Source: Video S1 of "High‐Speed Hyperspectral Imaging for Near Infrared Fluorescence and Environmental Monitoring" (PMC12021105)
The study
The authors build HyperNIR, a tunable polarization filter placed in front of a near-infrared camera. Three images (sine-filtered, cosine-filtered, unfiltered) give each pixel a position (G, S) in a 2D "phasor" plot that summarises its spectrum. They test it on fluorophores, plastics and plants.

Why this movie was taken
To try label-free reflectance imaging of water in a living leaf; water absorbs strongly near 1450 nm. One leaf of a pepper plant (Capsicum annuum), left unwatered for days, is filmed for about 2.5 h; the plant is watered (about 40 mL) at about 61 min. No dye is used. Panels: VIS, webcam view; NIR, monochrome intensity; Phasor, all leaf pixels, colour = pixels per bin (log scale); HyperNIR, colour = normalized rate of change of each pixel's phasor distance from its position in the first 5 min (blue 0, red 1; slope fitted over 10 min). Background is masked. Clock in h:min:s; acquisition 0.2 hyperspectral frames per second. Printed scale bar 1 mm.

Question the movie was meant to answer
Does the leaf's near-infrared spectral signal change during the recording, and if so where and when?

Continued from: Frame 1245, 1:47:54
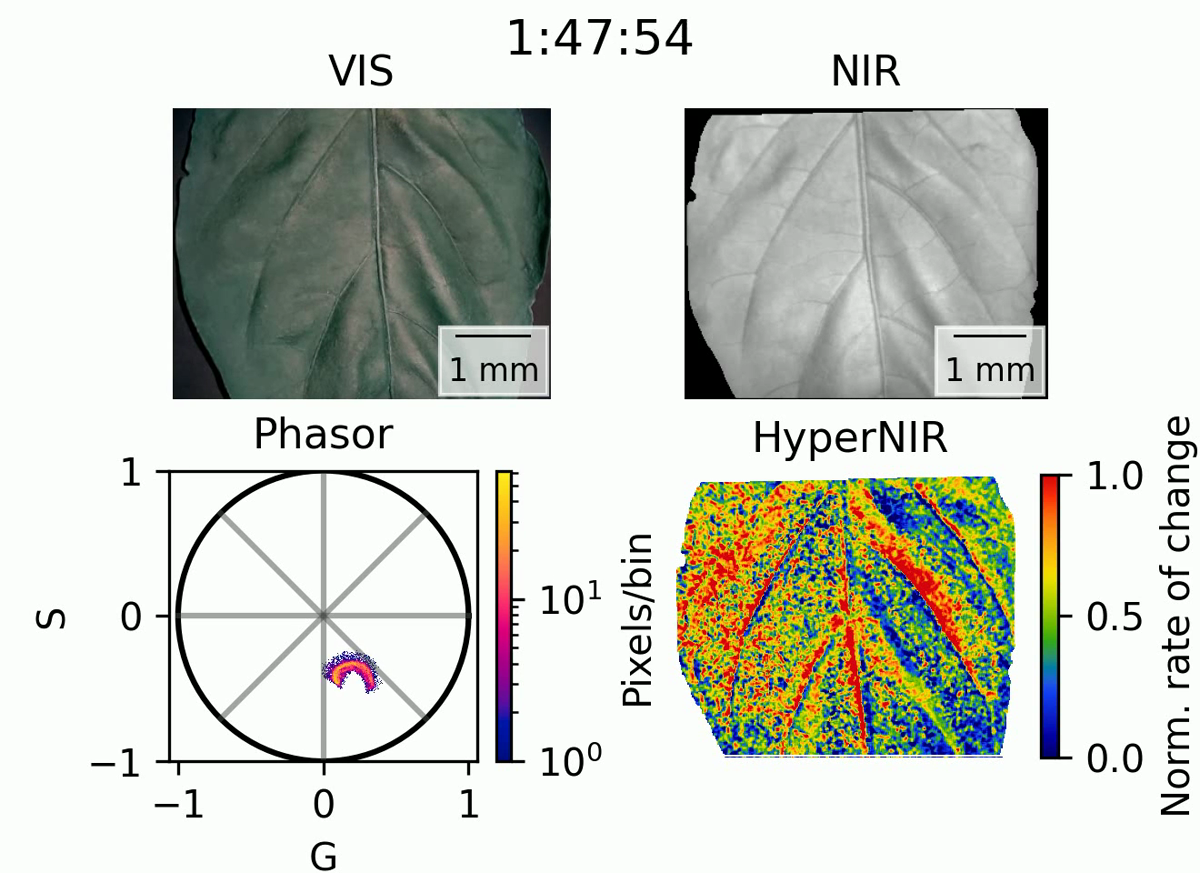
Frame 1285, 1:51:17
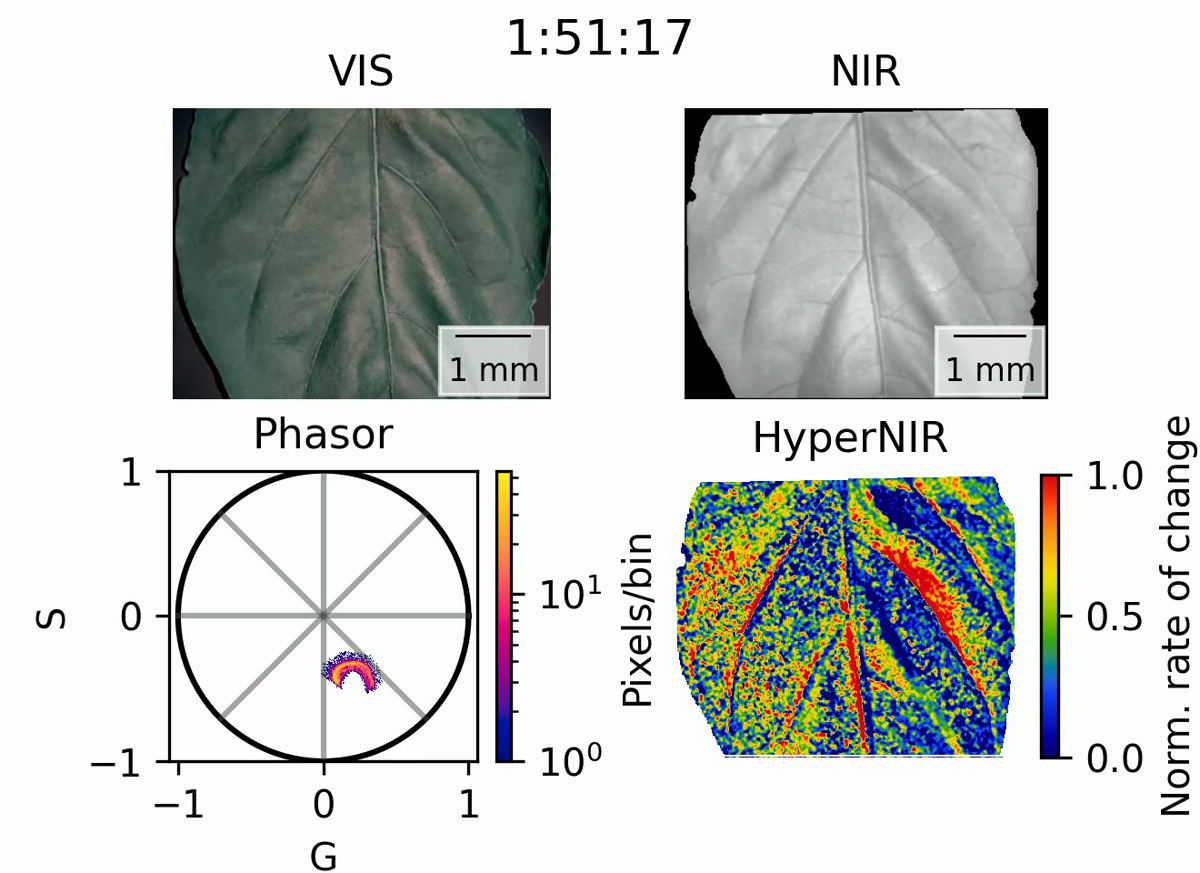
The leaf's broad mesophyll signal is fading in the rate map about 50 min after watering, yet the blade is reshaping faster than before. Rates fall from about 1:48:25 to 1:51:17. The basal and marginal blade on one half drops from high values to a mix of low and middling ones, but the midrib, the lateral veins and the broad strip on the other half stay near the top of the scale. NIR brightness still falls, to almost 3% below the start, so uptake has probably not stopped.

Refilling cells should slow as their water potential approaches that of the xylem, which could contribute to the mesophyll decline. Yet a loss this quick also resembles the baseline fluctuations.

The slow bands beside the midrib and between lateral veins deepen and widen, but they are not at rest: in NIR the band beside the midrib brightens while the persistently fast strips darken. Opposite changes on adjacent flanks favour tilting of turgid tissue between veins over finished refilling. Tissue moving back toward its starting state would read as zero here. The phasor arc is essentially unchanged.

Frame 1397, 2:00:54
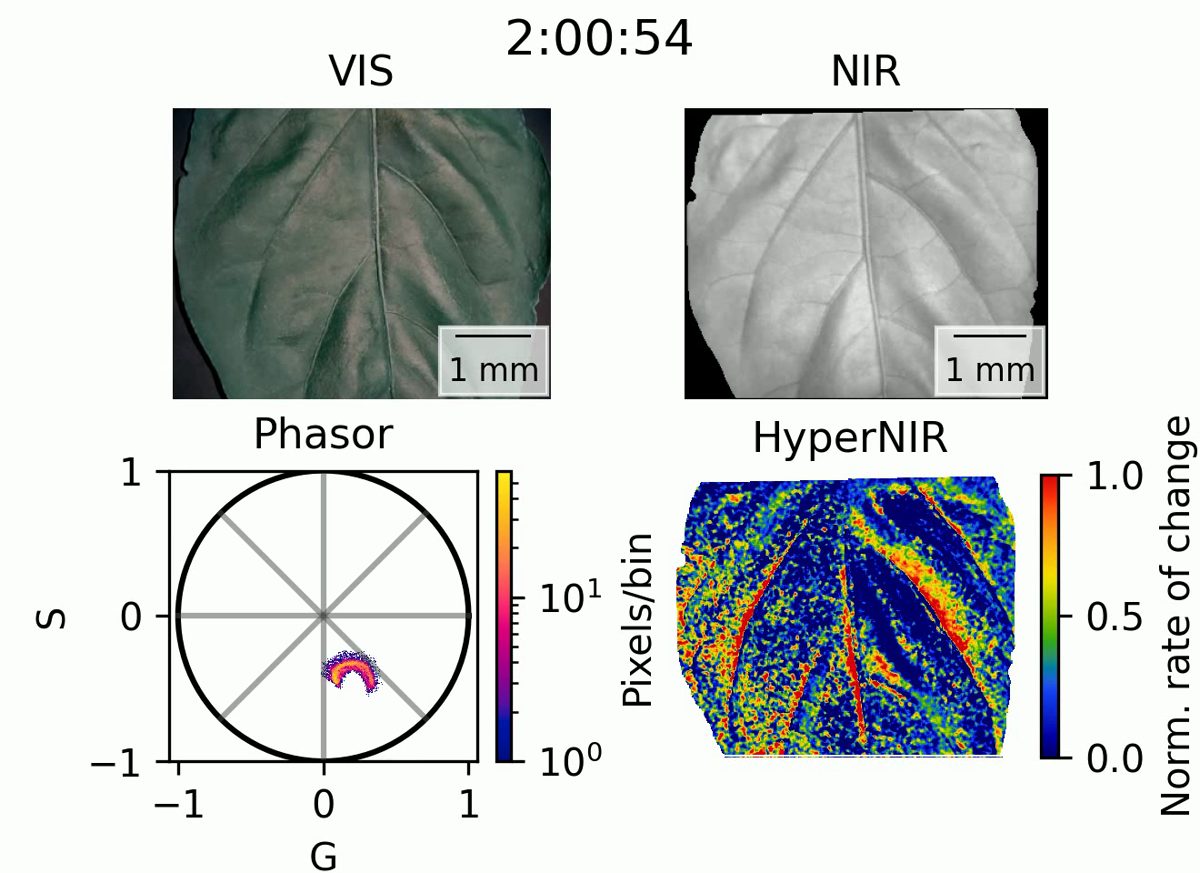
About an hour after watering, the leaf is reshaping at its fastest so far, even though its rate map is winding down. Ridges and hollows deepen between the veins in both visible and NIR views: shading contrast with the start grows from about 3% to 5% over these ten minutes. Swelling mesophyll held between stiffer veins would do this. NIR brightness is still falling, but more slowly, to about 3.4% below the start, which suits water gain approaching its end; tilt also affects it.

In the map the decline is uneven: rates sag by 1:56:14, partly recover at 1:57:47, then fall further by 2:00:54. The basal blade is now mostly low and tissue flanking the midrib near zero, while the margin on one half stays patchily active. This is not good evidence that early-supplied mesophyll has equilibrated, because the tissue beside the midrib has brightened past its original level while reading near zero. The broad strip along the opposite lateral vein stays near maximum until about 1:57:47, then weakens and narrows. Narrow lines along the distal midrib and lateral veins persist. The phasor arc barely moves.

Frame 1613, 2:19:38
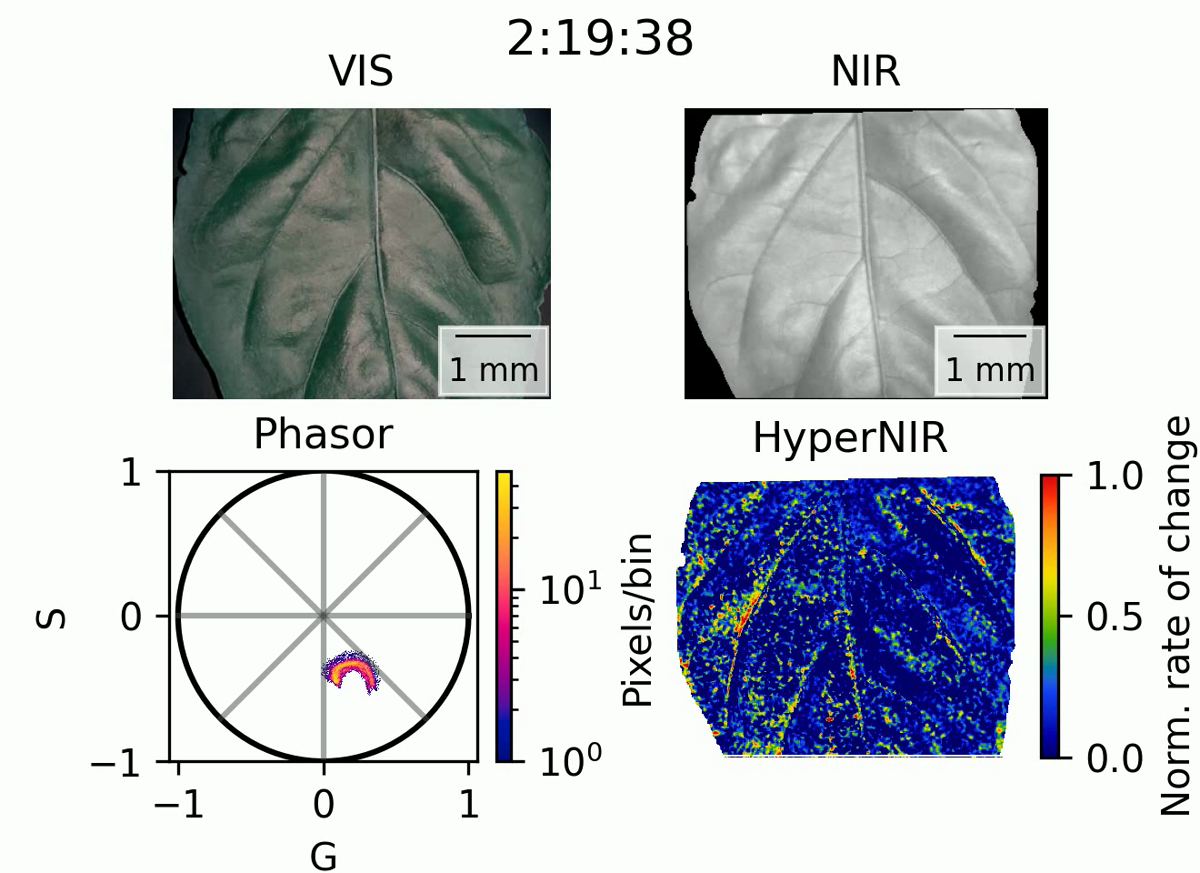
About 79 min after watering, the leaf's rate signal has almost ended, but its blade is still being sculpted. After a plateau near 2:04:02, mostly in the distal blade of one half, rates fall across the mesophyll by 2:10:16, and the broad strip along the opposite lateral vein breaks up and has nearly gone by about 2:16:30. By 2:19:38 most tissue is near zero, with residual change along one lateral vein and its nearby margin. NIR brightness stops falling at about 2:03, some 3.5% below the start, then recovers slightly. Together these fit mesophyll approaching water balance with the xylem.

The relief that was already visible an hour after watering keeps growing, more slowly: interveinal tissue rises between the veins, and a rounded bulge near the midrib toward the tip becomes obvious. Swelling mesophyll held between stiffer veins probably makes it bulge, so "unfolding" describes it poorly. Bulging also changes scattering and tilt, so neither NIR brightness nor the spectral change is water alone. Because relief still grows where the map is near zero, a low rate does not mean a resting leaf. The phasor arc remains nearly in place, so full rehydration is unproven.

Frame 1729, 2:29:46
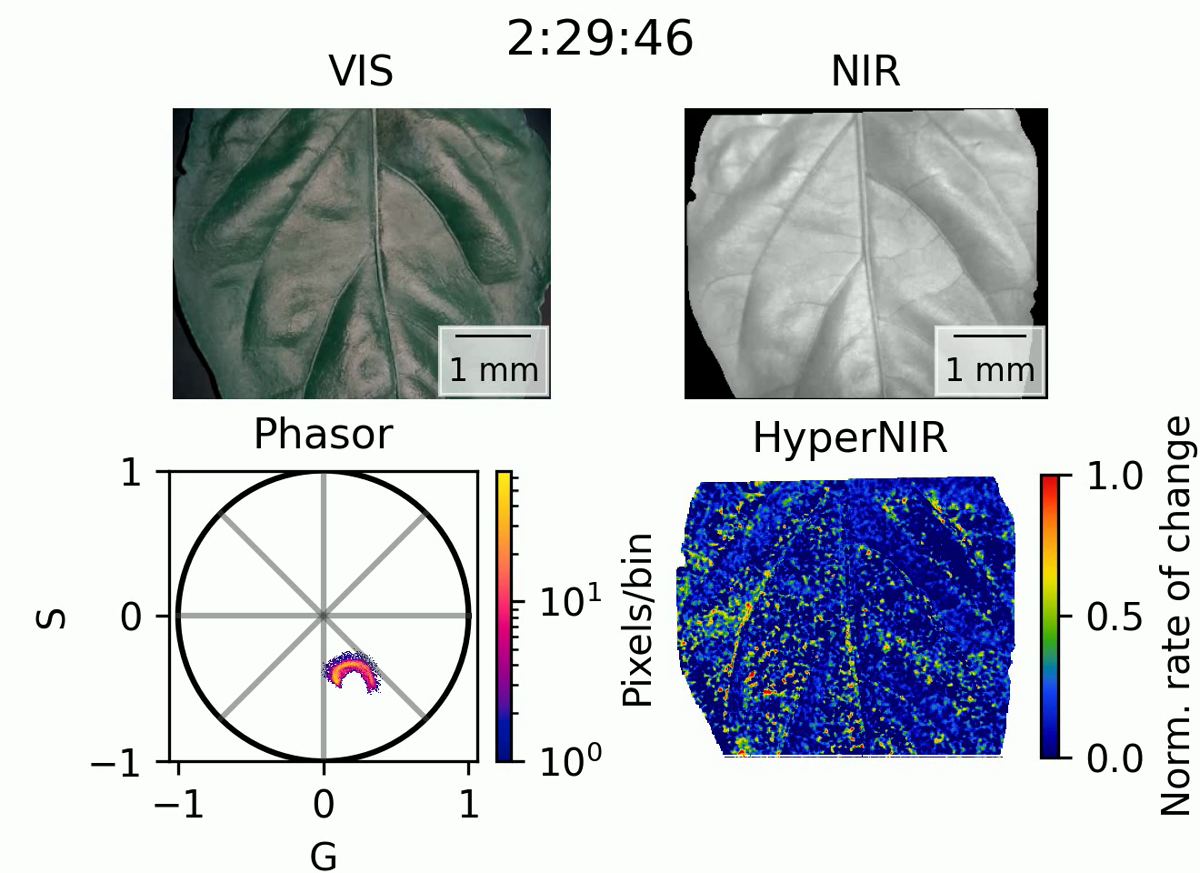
About 89 min after watering, the leaf is approaching a new steady state but has not reached it: its relief is still changing, at a little under half its fastest pace. Mean NIR brightness is now almost flat, about 3% below the start, which suits mesophyll close to water balance with the xylem, with refilling and evaporation nearly matched. In the rate map the strongest remaining patch, along one lateral vein and its nearby margin, slowly weakens and breaks up, while the distal midrib stays faintly traced. The raised interveinal tissue persists, as expected if regained turgor is being maintained.

Scattered fast points persist, especially in the distal blade on one half, and the map's overall level dips until about 2:23 and then rises slightly. They could mark slow local filling or the continuing bulging, but their isolation also fits noise.

Overall, the movie shows a delayed, patchy spectral response that rises and subsides after watering, with a lasting change of leaf shape. Rehydration is its likeliest cause, but one leaf without an unwatered control cannot prove this. In poplar, leaf water potential and hydraulic conductance recovered within 2 h of rewatering (PMC4236056), a similar time scale.

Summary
A leaf's xylem delivers water through midrib and lateral veins to mesophyll, where cell water, air spaces and blade shape all affect near-infrared reflectance. Over the first hour this droughted pepper leaf drifted slowly and steadily: its shading shifted in one direction in both visible and NIR views and its NIR brightness rose about 0.3%, while the rate map fluctuated weakly. Around watering, at about 61 min, the drift halted, and from about 1:06–1:10 it reversed across base and distal blade together. The leaf passed back through its starting appearance at about 1:23–1:26. The rate map lagged: basal mesophyll rose from about 1:12, the response was blade-wide by 1:28, peaked around 1:47:54 and subsided unevenly. NIR brightness fell about 3.5% by 2:03. The blade reshaped most quickly at about 2:00, was visibly sculpted by then, and was still changing slowly at the end.

The likeliest account is that the leaf was losing water, that restored root supply eased xylem tension, and that mesophyll drew in water and regained turgor until it neared balance with the xylem. Swelling probably bulged tissue between stiffer veins, adding tilt and scattering changes to any water signal.

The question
Yes: the leaf's spectral signal changes, and the movie shows when and where. The rate is weak before watering and near zero at 1:05:47, raised in basal mesophyll at 1:21:07, high across much of the blade and along veins at 1:47:54, and mostly low again at 2:29:46. The two halves differ: one responds broadly, the other in bands along lateral veins.

The map needs care. It appears to show only growing distance from the first minutes, so a leaf returning toward its start reads as zero. That probably hides the first ten or so minutes of response, and it may help to explain bands that read near zero while they visibly brighten. The cause is answered only partly. The reversal soon after watering and the NIR darkening fit rehydration, but there is one leaf, no unwatered control and strong reshaping. The phasor arc barely moves, so neither the amount of water gained nor full recovery can be read.

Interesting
First, the leaf's drift stops near the time of watering and reverses 5–9 min after it, in base and distal blade alike, whereas the rate map suggests a later, base-first start. Xylem tension may ease along the whole vein network before mesophyll refills. I am fairly confident of the reversal, less of its cause. Pressure-probe readings at several sites, with an aquaporin inhibitor or imaging of embolised vessels, would test it; a signed map of phasor change would show what the rate hides.

Second, fast and slow bands lie side by side along veins, and they change in opposite directions: fast strips darken in NIR while slow ones beside the midrib brighten. Reshaping begins early, is fastest after the peak rate, and continues as rates fade. Veins may restrain swelling mesophyll, so it buckles. The reshaping is certain; turgor as its cause is probable. Simultaneous 3D surface and thickness imaging, repeated on a flattened leaf, would separate shape from water.

Third, the rate map's vein-aligned signal comes and goes before watering while the leaf's shading drifts on in one direction. The steady drift may be slow drying; the fluctuation is more likely noise or lighting. Gas exchange measurements, a reflectance standard and an unwatered leaf filmed alongside would distinguish these.

